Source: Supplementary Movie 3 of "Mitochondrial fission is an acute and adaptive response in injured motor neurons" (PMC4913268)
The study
The authors made a transgenic mouse (Atf3:BAC Tg) in which nerve injury switches on a mitochondria-targeted GFP and cre recombinase in the injured neurons. They cut the sciatic nerve and study the shape, transport and condition of mitochondria, comparing these mice with mice that also lose the fission gene Drp1 in injured neurons.

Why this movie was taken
It is one of four live recordings used to compare mitochondrial transport in the two genotypes at 3 and 7 days after injury. This one shows the Atf3:BAC Tg mouse, with Drp1 intact, 7 days after the cut. The sciatic nerve was exposed in the anaesthetised living mouse and imaged by confocal microscopy (×60 water-immersion objective) in a single focal plane. Green is GFP in mitochondria of injured neurons. Single panel, a narrow horizontal strip; 200 frames, one every 5 s, about 17 min. No clock or scale bar is visible in the first and last frames.

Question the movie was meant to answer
Do GFP-labelled mitochondria in the injured nerve move or stay in place during the recording, and if they move, how fast and how often?

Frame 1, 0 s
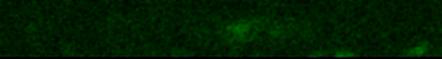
The strip shows part of a living sciatic nerve, where axons cut a week ago remain connected to their cell bodies. In these neurons, injury has activated the Atf3-driven transgene, so GFP is targeted to their mitochondria and uninjured cells should stay dark. The GFP is probably made mostly in the distant cell body, so labelled mitochondria in the nerve have likely travelled there, or fused with ones that did.

In axons generally, kinesin carries mitochondria outward along microtubules and dynein carries them back, while many sit anchored where ATP and calcium buffering are needed. A regrowing axon needs this supply for building membrane and cytoskeleton. Drp1, intact here, divides mitochondria into shorter pieces that are probably easier to haul. The recording asks how many move, how fast and how often.

At this moment the labelled population in the focal plane looks sparse: one diffuse GFP patch lies mid-strip with a fainter one beside it, and brighter, compact patches lie along one edge, perhaps in a neighbouring axon. Each could be one mitochondrion or an unresolved cluster, and the hazy ones may lie partly out of focus. The dark stretches between them may hold unlabelled or out-of-plane mitochondria. A single frame cannot tell moving from anchored organelles.

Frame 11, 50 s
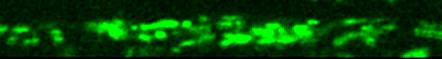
The injured axon turns out to be crowded with mitochondria, so my earlier "sparse" reading was wrong: most of its labelled organelles lay outside the focal plane. Through 45 s, hazy patches sharpened and dimmed roughly where they were; by 50 s short rods, rounded bodies and dense clusters fill a band along the axon. Synthesis and import of GFP take far longer than seconds, and motor-driven transport would deliver mitochondria one by one, not along the whole visible length together. The living nerve probably shifted in depth, perhaps with breathing or pulse, bringing the axon into the plane. Several small mitochondria or clusters beside it fade at the same moment, as expected if the plane changed.

Until 45 s, those neighbours mostly held their positions, suggesting anchoring. The apparent lengthening of one central rod could be focus rather than growth or fusion. In contrast, a faint small mitochondrion beyond that rod may move away from it by more than two rod-lengths between 10 and 25 s, though its faintness makes this run uncertain. Intact Drp1 may help keep many mitochondria short, though this mouse alone cannot show that.

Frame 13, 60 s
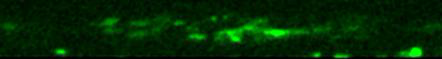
The axon's mitochondria slip back out of the focal plane as the nerve settles toward its earlier depth; they are not carried away or losing GFP. At 55 s many rods and clusters are still resolved, but by 60 s most are dim along the whole visible length. The compact neighbours that vanished at 50 s are back near their earlier places, and this reciprocal exchange strengthens the depth-shift explanation.

The pattern at 55 s differs from that at 50 s, probably because the plane cut another level of an axon with mitochondria through its thickness. A long rod-like profile then fades along one arm while its brighter part remains, which is not evidence of Drp1-driven division.

Between 55 and 60 s, axonal and neighbouring mitochondria shift together by a small, similar amount, as tissue drift would produce. Relative to one another, those still identifiable stay put, so they are probably anchored or paused. Motor-driven runs could still have been missed while the plane changed.

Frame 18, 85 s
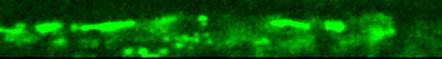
Most mitochondria stay anchored or paused from 60 to 80 s, while a few probably travel under motor power. With the nerve steady, the compact neighbours and the brightest axonal cluster hold their places, so tissue drift cannot easily explain what happens beyond the cluster's tapering end: a faint small mitochondrion appears to advance away from it between 65 and 80 s, by up to about two-thirds of its length per frame and then less. Another near the opposite end of the strip may shift the same way. Both resemble the faint run suspected before 25 s, which strengthens the case for directed transport, though changing focus could mimic parts of them. Without knowing where the cell body lies, kinesin- and dynein-driven movement cannot be told apart.

At 85 s the nerve shifts abruptly again, replacing this population with thick, elongated profiles and hazy, out-of-focus ones. Fusion would not remodel the whole field within 5 s, so these are probably mitochondria from another depth or axon. The long profiles could be single organelles or unresolved chains, even with Drp1 intact.

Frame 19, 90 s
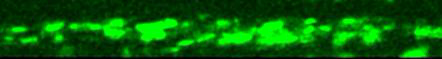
The injured axon's crowded mitochondrial population comes back into the plane as the nerve keeps shifting, so this interval shows tissue movement rather than transport. The long profiles seen at 85 s give way within 5 s to short rods and dense clusters along the whole visible length. Motors hauling organelles singly could not restock the axon everywhere at once, and division of the long mitochondria would not add so much labelled material beside them.

The largest clusters probably consist of several mitochondria packed side by side, since one keeps a dimmer gap inside it and has an uneven outline; saturated GFP hides their boundaries, so fusion or swelling cannot be inferred. Many separate rods lie roughly along the axon, as expected for mitochondria aligned with microtubules. None can be matched confidently to 85 s, so this step says nothing about how fast or how often they move.

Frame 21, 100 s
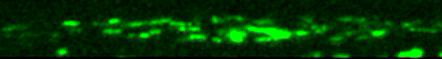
The axon's crowded clusters prove to be several mitochondria packed side by side, and one mitochondrion beyond them has probably made a motor-driven run. At 95 s the largest cluster, saturated at 90 s, resolves into a chain of rods above separate rounded bodies. A slightly different focal depth would explain this, since signal falls along the whole axon; a burst of Drp1 division is not needed. Likewise, two profiles that look joined at 100 s need not have fused.

Near one end of the strip, a short rod holds still from 90 to 95 s, then by 100 s lies about one rod-length farther along the axon, toward the clusters. The compact neighbour beside it and the large rounded body mid-strip barely move, so tissue drift alone is unlikely. If the rod is 1–2 µm long, its speed would be roughly 0.2–0.4 µm/s, within the range known for motor transport. With one step, replacement by another mitochondrion entering the plane remains possible.

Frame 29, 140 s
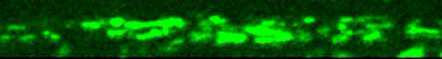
The axon keeps most of its mitochondria in place from 100 to 125 s, while the suspected runner continues toward the clusters and slows, which strengthens my reading of a motor-driven run. That rod advances about half its length between 100 and 105 s, then creeps less than half a length over the next 15 s. Meanwhile the rods just ahead, another rod farther along and the compact neighbour barely shift. Engaged motors followed by a pause or docking would fit; a pull between opposing motors is another possibility. At 125 s its profile stretches to meet the stationary rod ahead, but alignment or overlap is as likely as fusion.

Another bright mitochondrion near the opposite end may move the same way between 120 and 125 s, though two positions cannot establish its identity.

By 135 s the nerve has shifted depth again: the compact neighbour dims while clusters brighten along the axon and new rods appear. The thickened, joined profiles at 140 s therefore need not reflect fusion or swelling, and the runner cannot be followed reliably.

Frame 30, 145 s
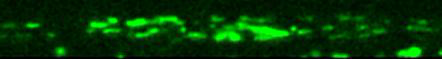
The axon keeps its main mitochondrial clusters in place while the nerve moves again in depth, back toward its earlier level. The compact neighbour that had dimmed is sharp again near its old position, while the axon's mitochondria fade, most strongly toward one end. Bleaching or loss of GFP would not brighten one set while dimming another within 5 s, and the uneven fading suggests that the nerve also tilts slightly.

The thick, joined profile of 140 s now separates into at least two rods lying nearly end to end, with another alongside. This supports my caution about fusion: these were probably closely packed mitochondria blurred together, and their separation is no evidence of Drp1-driven division.

A bright rod now lies near the end where the suspected runner started, and small profiles appear beside the central clusters. Any could be travelling, but entry into the plane is equally plausible, so this step adds no reliable speed.

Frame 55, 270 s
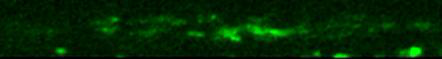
Most of the axon's identifiable mitochondria stay anchored over these two minutes, while the nerve carries them through the focal plane and a few others run past. By 165 s the plane cuts a crowded level of the axon, and several compact neighbours dim or vanish. By 210 s those neighbours are back, and the axon again shows much of its 145 s arrangement: two roughly parallel rows of rods, a short isolated rod and the tapering central cluster. A population moving steadily as a whole would not return to the same layout.

After 210 s the axon fades, leaving the cluster and short rod dim but in place at 270 s. The brightest neighbour stays sharp, so the axon has probably moved out of focus again; nothing here indicates GFP loss.

Beyond the cluster's tapering end, where few residents obscure the view, mitochondria probably run away from it under motor power. One advances more than two rod-lengths between 230 and 240 s, and another about four between 245 and 255 s, the direction of the earlier suspected runs. If the short isolated rod is 2 µm long, these moved at roughly 0.4 and 0.8 µm/s. The neighbours barely shift, so drift is unlikely.

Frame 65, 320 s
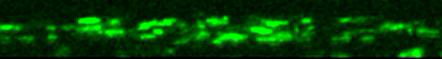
The axon keeps its anchored mitochondria in place from 270 to 310 s, while others travel past at very different paces. The short isolated rod, the central clusters and the compact neighbours hold their spacing, swaying together slightly along the axon. Their repeated dimming and recovery, bright at 280 and 295 s and fainter at 285 and 305 s, probably reflects small depth shifts of the living nerve.

In the lower part of the axon, a long, thin, dim mitochondrion creeps from the end of the strip toward the central clusters: its trailing end advances by about two lengths of the short rod between 275 and 310 s, or roughly 0.1 µm/s if that rod is 2 µm. In the upper row, a small bright mitochondrion may gain about one rod-length in the same direction between 285 and 310 s. Weak or intermittent motor pulling would fit both, although focus changes blur their outlines.

By 320 s the nerve shifts depth again: most neighbours dim while thick, packed rods fill the axon, so neither fusion nor mass arrival is needed. Even so, one thick rod in the upper row advances nearly a rod-length between 315 and 320 s while residents stay put, so some of these rods are probably moving.

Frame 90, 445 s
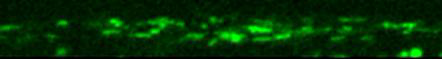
The axon keeps an anchored mitochondrial network while larger mitochondria run along it in one direction, several of them followed here from frame to frame. From 360 to 445 s a stacked pair of rods, a curved rod beside it and the central clusters keep their spacing. Between 325 and 340 s a thick rod enters near one end and advances about four lengths of the short low rod, toward the stacked pair. Another lies above the curved rod at 340 s, crosses above the central clusters by 360 s and is beyond them by 370 s, about eight rod-lengths in 30 s. If that low rod is 2 µm long, both move at roughly 0.5–0.6 µm/s, well within the range for motor transport. The compact neighbours barely sway, so drift cannot explain them.

This also explains why thick rods appear beside the stacked pair and are gone within 20–25 s. I therefore leaned too heavily on depth shift at 320 s, although the nerve clearly does shift at 390–400 s, when the neighbours blur and hazy profiles replace sharp ones. Without the position of the cell body, kinesin- and dynein-driven transport cannot be told apart.

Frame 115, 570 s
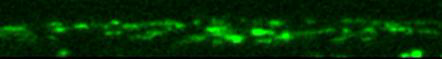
The axon keeps its resident mitochondria anchored while others travel through it, which strengthens my last reading. At 445, 485 and 570 s the compact neighbours and central clusters sit at nearly the same level of focus, so these times can be compared. The curved rod, the lower rod of the stacked pair and a faint mitochondrion near one end all keep their places. Yet beside them, thick bright rods occupy the upper row at 485 s, where thinner or no profiles lay at 445 s, and by 570 s these have thinned or gone.

The frames between show where such rods go. A bright rounded mitochondrion just before the lower central cluster at 495 s lies above the clusters by 505 s and well beyond them by 525 s, about seven lengths of the short low rod in 30 s. At 2 µm per rod that is roughly 0.45 µm/s, slower in the middle of the run than at either end, as motors pausing briefly would produce. It moves the same way as the 340–370 s run, past residents that stay docked.

By contrast, the nerve clearly shifts depth at 465–475, 515 and 550–560 s, when neighbours dim or vanish, so the very long rods at 465 and 550 s are not evidence of fusion.

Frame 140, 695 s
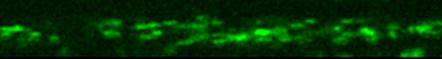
The axon keeps a resident set of mitochondria docked while others run past, some close enough to merge visually with them. The curved rod, the stacked pair and the lower central cluster stay put. A thick rod beside the stacked pair at 600 s can be followed through nearly every frame along the upper row: past the curved rod by 620 s, above the central cluster by 635 s, and beyond it by 650 s. It covers about ten lengths of the short low rod in 50 s, or roughly 0.4 µm/s if that rod is 2 µm, with faster and slower steps. This is motor transport rather than drift, since the residents beside it barely move, and it runs the same way as the earlier travellers.

Other thick rods come and go beside the residents. A long one covers the thin profile beyond the tapering cluster at 610 s, is gone by 630 s, and leaves the thin profile visible again by 655 s. Bright upper members of the central clusters also disappear by 610 s, so I was too broad in calling whole clusters anchored. The different patterns at 590, 625 and 665–675 s, with the neighbours blurred or missing, mark depth shifts.

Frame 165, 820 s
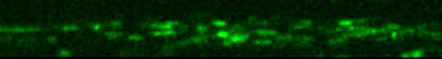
The axon keeps its resident mitochondria docked while a busy stream of others passes them, all those I can follow going the same way. The curved rod, the lower central cluster and, when in focus, the compact neighbours hold their places. The stretch beside the stacked pair, empty at 695 s, holds a thick rod at 715 s, a long oblique one at 760 s, only small dots at 780 s and two short rods at 800 s, as fresh travellers would produce.

Three can be followed. One leaves the curved rod at 720 s, passes the lower central cluster near 740 s and is far beyond it by 765 s, about nine lengths of the short low rod. A small one above the cluster at 760 s gains more than three by 775 s. Another crosses above the clusters between 790 and 820 s, over nine in 30 s. At 2 µm per rod these move at roughly 0.4, 0.5 and 0.6 µm/s. The bright pair beside the cluster at 820 s lay farther back at 810 s, so they are new arrivals, not the pair seen there at 800 s.

From about 720 s one short rod stays between the stacked pair and curved rod, where none was resolved before; it has probably docked. The axon's dimming at 735 s and the lost neighbours at 790–795 s are depth shifts.

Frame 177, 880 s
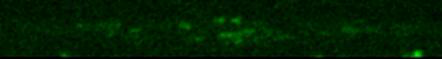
The injured axon carries a stream of mitochondria past its docked residents, in the same direction as the earlier runs. Between 825 and 840 s, bright mitochondria beside the lower central cluster advance away from the stacked pair, by nearly one length of the short low rod every 5 s. Between 850 and 860 s, several bright mitochondria near one end advance similarly, the leading one by nearly one and a half rod-lengths per frame, with more following into 870 s. If the rod is about 2 µm long, they move at roughly 0.4–0.6 µm/s, within the range for motor transport. The lower central cluster and compact neighbours only sway slightly, so tissue drift cannot explain this. Whether kinesin or dynein pulls them remains unknown.

Between these two episodes the nerve shifts depth: at 845 s both neighbours vanish and a very long profile fills one end of the axon, more likely a chain or another level than a fusion product.

By 880 s residents and travellers have faded together while one neighbour stays bright, suggesting another depth shift rather than departure. The background also swings from frame to frame, so display or detector level contributes to the apparent brightness.

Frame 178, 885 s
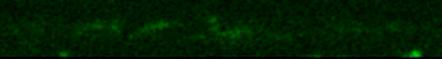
The nerve is probably still moving through depth, exposing another level of the injured axon. Axonal mitochondria dim further, the far stretch beyond the central cluster most of all, while the two compact neighbours hold their places. Bleaching would not act so unevenly in 5 s.

The lower central cluster remains in place, as expected for docked mitochondria. Of the two mitochondria above it, one is lost from view and the other is faint near its old position. At a lower level, a small mitochondrion that lay between the curved rod's place and the cluster has probably moved on: a similar profile now lies about one and a half rod-lengths nearer the cluster, in the direction of the stream. One faint step cannot settle its identity.

Between the cluster and the nearer end of the strip, a long oblique profile appears, several rod-lengths long, where only a short, faint profile lay before. It could be one long mitochondrion or a chain of short ones. Appearing all at once within a dimming axon, it more likely came into focus than arrived by motor transport or formed by fusion.

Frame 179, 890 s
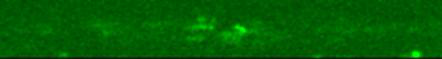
The injured axon probably keeps both processes going: the nerve stays unsteady in depth, while one mitochondrion runs on. The small profile that lay just before the lower central cluster at 885 s is gone, and a brighter mitochondrion now lies beside the cluster, about one and a half rod-lengths farther along at nearly the same level. That repeats the step suspected at 885 s, so this is probably one motor-driven organelle, although its rise in brightness means a better-focused one could have replaced it.

The long oblique profile of 885 s is gone after one frame. Clearing its place entirely would need an unusually fast run, so slipping out of focus is likelier, and this supports my view of how it appeared. Between its former place and the central cluster, three short profiles now lie at different levels. The lowest matches the resident short rod regaining focus; the upper two could be travellers or newly in focus, and they need not be fragments of the oblique profile made by Drp1.

The lower cluster and the two compact neighbours hold their positions, so the nerve has not slid appreciably lengthwise. Because the background rises uniformly, detector or display level contributes to these brightness changes, which say nothing about GFP content.

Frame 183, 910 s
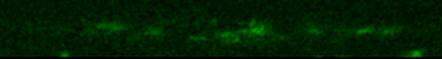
The injured axon carries another stream of mitochondria past its docked residents, in the same direction as before. The bright mitochondrion seen beside the central cluster at 890 s can be traced through a fainter profile just beyond it at 895 s to a sharp rod at 905 s, and probably to the farther of two short rods at 910 s. It advances about one and a half to nearly three lengths of the short low rod per frame, about eight in 20 s. Near the opposite end, two faint profiles at 905 s advance similarly by 910 s, each keeping its level in the axon.

The compact neighbours, lower central cluster and short low rod hold their places, so tissue sliding is unlikely. If that rod is 2 µm, the first traveller moves at roughly 0.8 µm/s, the fastest run so far, though 5 s sampling leaves identities uncertain. In resting mouse saphenous axons mitochondria average about 0.3 µm/s, and about 0.7 µm/s when the nerve fires at 50 Hz (PMC3876979), so this is fast but plausible.

Of the three profiles near 890 s, the low one persists while the upper ones have left by 895 s and may have been travellers. The falling background says nothing about GFP loss.

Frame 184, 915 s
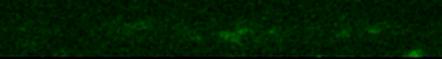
The axon probably keeps its stream of mitochondria moving in the same direction as at 910 s, although the whole population dims. Toward the end where two faint profiles advanced earlier, a rod in the upper row now lies about one and a half lengths of the short low rod farther along at nearly the same level. Beyond the central cluster, another faint mitochondrion may have advanced similarly. The compact neighbours, lower central cluster and short low rod hold their places, so tissue sliding cannot produce these steps. If that rod is 2 µm, this gives roughly 0.6 µm/s, plausible for motor transport, but faintness leaves identities uncertain.

The bright mitochondrion above the central cluster is gone from its place. A faint spot slightly ahead might be the same organelle, but it may simply have left focus. Residents and neighbours dim too, so a depth or detector change probably contributes, and GFP loss is not implied.

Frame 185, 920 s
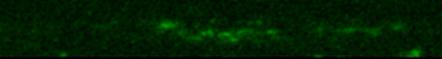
The injured axon's mitochondria come back into clearer view, and one has probably made another motor-driven step through the upper row. The lower central cluster and short low rod brighten where they were, and the compact neighbours shift only slightly, so docked residents have mostly regained focus.

In contrast, a bright mitochondrion now lies in the upper row before the central cluster, where nothing was discernible 5 s earlier. The hazy profile behind it at 915 s is no longer distinct there. If these are the same, it advanced about one and a half lengths of the short low rod toward the cluster, roughly 0.6 µm/s if that rod is 2 µm. This matches its suspected step from 910 to 915 s, so three positions now fit one steady run. Its sharp rise in brightness still means another mitochondrion could simply have entered the plane.

Beyond the cluster, a long thin profile now spans two previously separate spots. Aligned mitochondria coming into focus, or one passing between them, would explain this without fusion.

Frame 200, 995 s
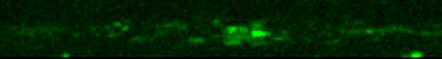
The axon keeps its residents docked while several mitochondria run past them, all in the direction of the earlier streams. One crosses nearly the whole visible length: it lies near the stacked pair at 935–940 s, nears the central cluster by 955 s, sits beside it at 960 s as a bright rod and is far beyond it by 980 s. That is about sixteen lengths of the short low rod in 45 s, or roughly 0.7 µm/s if that rod is 2 µm. It then slows, and has left by 995 s. A long bright profile beside the cluster at 930 s made a similar run, reaching the far stretch by 955 s. The low rod, lower cluster and compact neighbours only sway slightly, so tissue drift cannot explain either.

The upper-row mitochondrion from 920 s is overtaken by these. It nearly stalls until 955 s, then creeps in steps and probably lies over the cluster by 995 s, about 0.1 µm/s overall, as motors pausing and re-engaging would produce. So fast and slow travellers share this axon. Dim mitochondria missing at 930 s and 960 s probably reflect display level, and the blocky cluster at 995 s is not evidence of fusion. Transport polarity remains unknown.

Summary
After nerve injury, neurons target GFP to their mitochondria, and motors carry some along microtubules while others stay docked, probably supplying local ATP and buffering calcium. The injured axon here was crowded with mitochondria, mostly short rods and clusters. At 0 s nearly all lay outside the focal plane, and repeated depth shifts of the living nerve (about 50, 85, 135, 165, 395, 465–475, 515, 550, 590, 625, 670, 790 and 845 s) made different sets appear and fade together. Through these shifts the lower central cluster and a few rods beside it kept their places, as docked residents would.

Faint runs were already suspected before 80 s. From about 310 s until the axon dimmed near 870 s, travellers passed the residents in a nearly continuous stream, and runs were still followed after that. The best-followed runs came at 340–370, 495–525, 600–650, 720–765, 790–820, 890–910 and 930–980 s, all in one direction, past the stacked pair or the central cluster. Residents and neighbours only swayed, so motors must have driven them. No fusion or Drp1-driven division could be established.

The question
Both behaviours occur. Some mitochondria stay docked for minutes, the lower central cluster for the whole recording, while many others move, overwhelmingly in one direction. I cannot exclude occasional runs the other way in the crowded rows.

Taking the short low rod as 2 µm, most runs go at about 0.4–0.8 µm/s, with slow creeping near 0.1 µm/s (275–310 and 920–990 s) and pauses between. In mouse saphenous axons, mitochondria average about 0.3 µm/s at rest and 0.7 µm/s during 50 Hz firing (PMC3876979). Passage is frequent, probably several per minute, but cannot be counted exactly because 5 s sampling, crowding and focus loss break identities. In uninjured sciatic motor axons, outward mitochondrial flux exceeds return flux more than threefold (PMC11544082), so the common direction is probably outward; without the cell body's position or a scale bar, neither polarity nor true speed is settled. The companion recording of a Drp1-lacking mouse at the same stage also shows runs, past larger stationary bodies, so running does not strictly need Drp1; one movie of each cannot show a difference in amount.

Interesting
Traffic is strikingly one-sided, in the upper, middle and lower parts of the axon alike. A regenerating axon drawing in mitochondria could do this, as could one clearing them. The one-sidedness is secure for this axon; its cause is a guess. Imaging with the nerve's orientation recorded and mitochondria photoactivated at one spot would reveal polarity.

The lower central cluster persisted while upper members beside it were replaced. It could mark a docking site, such as a node of Ranvier or a region of high calcium or energy demand. In sciatic motor axons mitochondria gather just distal to nodes and slow in passing them (PMC11544082), but in saphenous axons they do not gather there (PMC3876979). Persistence is secure; the cause is a guess. Caspr and syntaphilin staining of the same axon, plus calcium imaging, would test it.

The compact neighbours kept their positions for 17 minutes with no convincing run. They may be stalled mitochondria in another injured axon, perhaps damaged, or autofluorescent material in Schwann cells or macrophages. I cannot choose between these. Spectral imaging, a membrane-potential dye and correlative electron microscopy would distinguish them.

